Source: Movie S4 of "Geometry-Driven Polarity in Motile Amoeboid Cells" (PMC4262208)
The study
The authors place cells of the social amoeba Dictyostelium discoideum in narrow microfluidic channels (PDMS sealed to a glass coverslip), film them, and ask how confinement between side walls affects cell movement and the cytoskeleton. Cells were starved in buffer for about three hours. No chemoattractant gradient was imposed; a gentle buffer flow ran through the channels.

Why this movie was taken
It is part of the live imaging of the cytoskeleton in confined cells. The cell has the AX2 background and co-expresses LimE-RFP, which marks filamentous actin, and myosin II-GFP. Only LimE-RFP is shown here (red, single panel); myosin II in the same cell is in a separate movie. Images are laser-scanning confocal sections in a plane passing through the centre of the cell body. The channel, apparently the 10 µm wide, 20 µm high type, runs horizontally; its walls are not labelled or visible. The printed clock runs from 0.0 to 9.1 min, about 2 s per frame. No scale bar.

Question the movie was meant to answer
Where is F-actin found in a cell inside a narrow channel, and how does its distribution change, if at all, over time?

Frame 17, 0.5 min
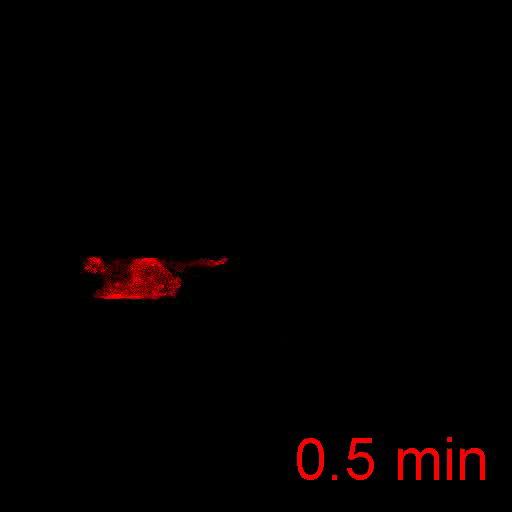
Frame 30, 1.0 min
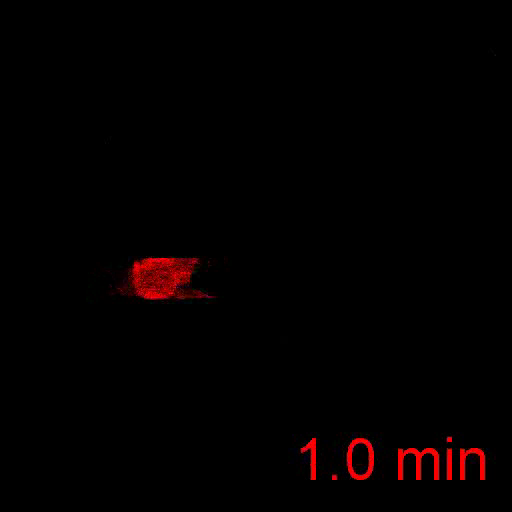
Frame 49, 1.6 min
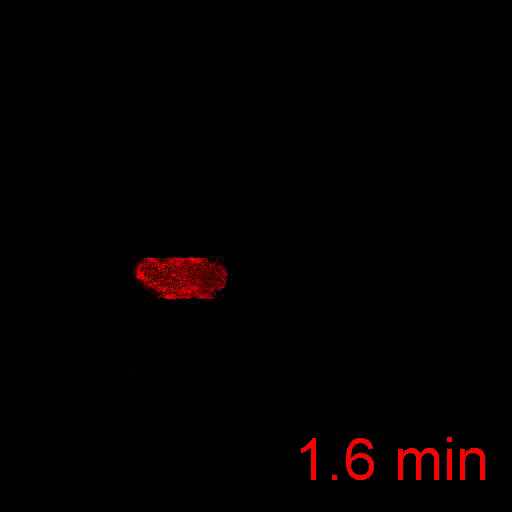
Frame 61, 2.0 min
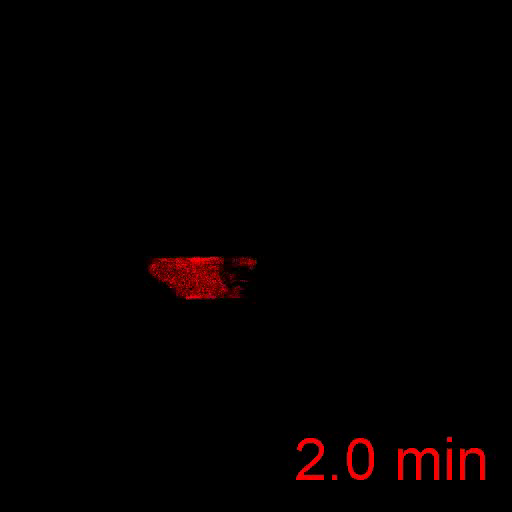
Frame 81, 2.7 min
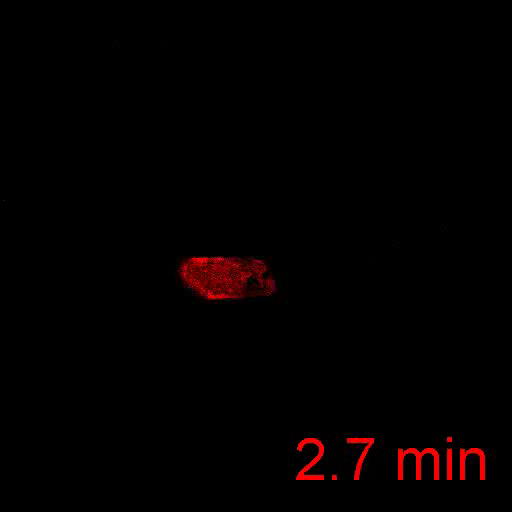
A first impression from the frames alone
Wall F-actin forms discrete, stationary, short-lived foci that are replaced a few micrometres ahead, as if the cell steps along the walls. Seen: LimE-rich patches form at wall contacts, stay nearly fixed while the body passes, and fade near the rear as others brighten ahead. At 3.1 min two second-wall foci sit about 4 µm apart (if the cell's span is 10 µm) with a scalloped notch between them. Replacements at 7.2-7.5 and 9.0 min appear about 5-6 µm ahead. Inference: a 4-6 µm spacing at roughly 10 µm/min implies a new site about every 25-35 s, close to the 20-25 s the patches last, so wall contact may be quantised rather than a continuous actin-lined cortex. Known: stationary actin foci exist beneath crawling Dictyostelium. A preferred spacing on side walls is not given by the background.

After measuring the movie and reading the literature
Squeezed amoebae form stationary actin spots on walls
In one channel-confined Dictyostelium cell, brief actin-rich spots on the side walls mostly stay put while the cell slides past and makes new ones, usually further forward; the source paper already reports these stationary spots, and a fixed 'step length' between them failed the tests that could be run.

What this movie cannot test comes first: there is one cell, no adhesion or membrane marker and no change of speed, so adhesion, cause and a preferred step are untested or came out against.

What is seen is clear. In this Dictyostelium cell, F-actin brightens in patches where the body touches the side walls. The patches mostly hold their place while the cell passes at 9 µm/min, then fade as others brighten. After 8 s the wall pattern has shifted 0-1 px, mid-cell actin 4 px and the cell 5 px. Tracked singly, 51 of 59 wall foci move at less than half the cell speed and 30 of 59 are strictly at rest. The first count is weak evidence, since 11 of 15 faint mid-cell tracks also pass; the strict one separates better, with 3 of 15. Median lives are 18-22 s, though thresholds move this from 12 to 56 s.

Forward replacement is a tendency: the next focus is born forward in 42 of 57 cases. A quantised step is not supported. Only 10 of 57 steps are 4-6 µm, and steps and intervals change with the detector. The one hint, a second-wall correlation of 0.17 near 5 µm, is equalled by the mid-cell control and by random foci in 4-40% of runs. Simultaneous foci do sit 4-5 µm apart, but each is 2-3.6 µm wide and most frames show only one. Focus brightness did not clearly follow the 67 s protrusion cycle. Myosin II is, if anything, dimmer where LimE is bright, against a thickness artefact.

The repeat is partial. In the myosin II-null cell, 18 of 23 tracks on one wall are slower than half the cell speed, but only 3 of 12 on the other. Movie S7 shows wall actin bands in one still volume.

The source paper reports the finding: its abstract names stationary wall foci, and Fig. 4 gives the schematic, kymograph and lifetimes from 10 recordings, mean about 10 s. The nearest other paper, PMC7849737, reports stationary wall foci lasting 13.8 s and recurring every 32.7 +/- 10.7 s, the recurrence the first reader inferred. Ventral dots of 15-20 s were known earlier.

Best reading, about 80% and for this cell: ordinary stationary actin foci forming at variable intervals on side walls. A true preferred spacing keeps about 7%.

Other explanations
1. A preferred spacing or quantised step, about 7%. For: simultaneous peaks sit 4.2/5.0 µm apart; second-wall secondary correlation 0.17 at 5.2 µm and 40 s. Against: the mid-cell control gives the same 0.17, and random foci reach it in 4-40% of runs depending on assumed number and size; only 10 of 57 steps are 4-6 µm; gap CV 0.38-0.62 (thresholds 1.5-1.7).

2. Foci set one-for-one by the alternating front protrusions, about 10-15%. For: protrusion supplies new contact. Against: fronts peak at 67 s, focus brightness at 43/29 and 94 s; positive-lag front-to-focus correlation at most 0.18, with -0.20 also present. Brightness is a weak proxy for focus birth, so not excluded.

3. Thickness, contact area or membrane lifting, about 5%. Against: myosin II-GFP in the wall zone correlates negatively with LimE (-0.40, -0.37). Lifting of membrane between foci is untested.

4. Compression, noise or clipping, about 2%. Against: persistence over many frames and different motion at wall and mid-cell. For: the tracker finds 15 weak mid-cell peaks too (6 at the higher prominence), so a minority of wall tracks may be noise.

5. A cortex carried with the cell: rejected for this cell as the main pattern; not rejected for the second wall of the myosin II-null cell.

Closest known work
PMC4262208 (opened; source): same movie, same stationary foci, lifetimes from 10 recordings. Left over: spacing and forward succession, which it does not measure in the passages read.

PMC7849737 (opened; nearest other paper): Dictyostelium in channels 2 µm high. Wall kymographs show stationary actin foci, duration 13.8 +/- 4.1 s, period 32.7 +/- 10.7 s (log-normal); focus number falls with speed (12 cells). Same structures, and the same recurrence as the first reader's 25-35 s (my tracker gave 14-15 s, my contour method 25-46 s). Differs in channel size and LifeAct marker; a spacing in µm was not found in the passages read. Nothing solid is left as new.

PMC9197732 (opened; review): cites Uchida and Yumura 2004 (20 s, anchorage points) and Bretschneider 2004 (15-20 s) for ventral dots on flat surfaces. Those originals were not opened.

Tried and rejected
Carried-along cortex: rejected as the main pattern in the Movie S4 cell, not on one wall of the S6 cell. Regular spacing: failed against random foci and the mid-cell control. Link to front protrusion: none clear. Thickness artefact: negative LimE-myosin correlation; rows and normalisation differ between channels, so I do not claim myosin exclusion. A check's duplicate and saturation tests used the wrong rows. Searches for stepping-motility and traction papers did not return the expected ones.

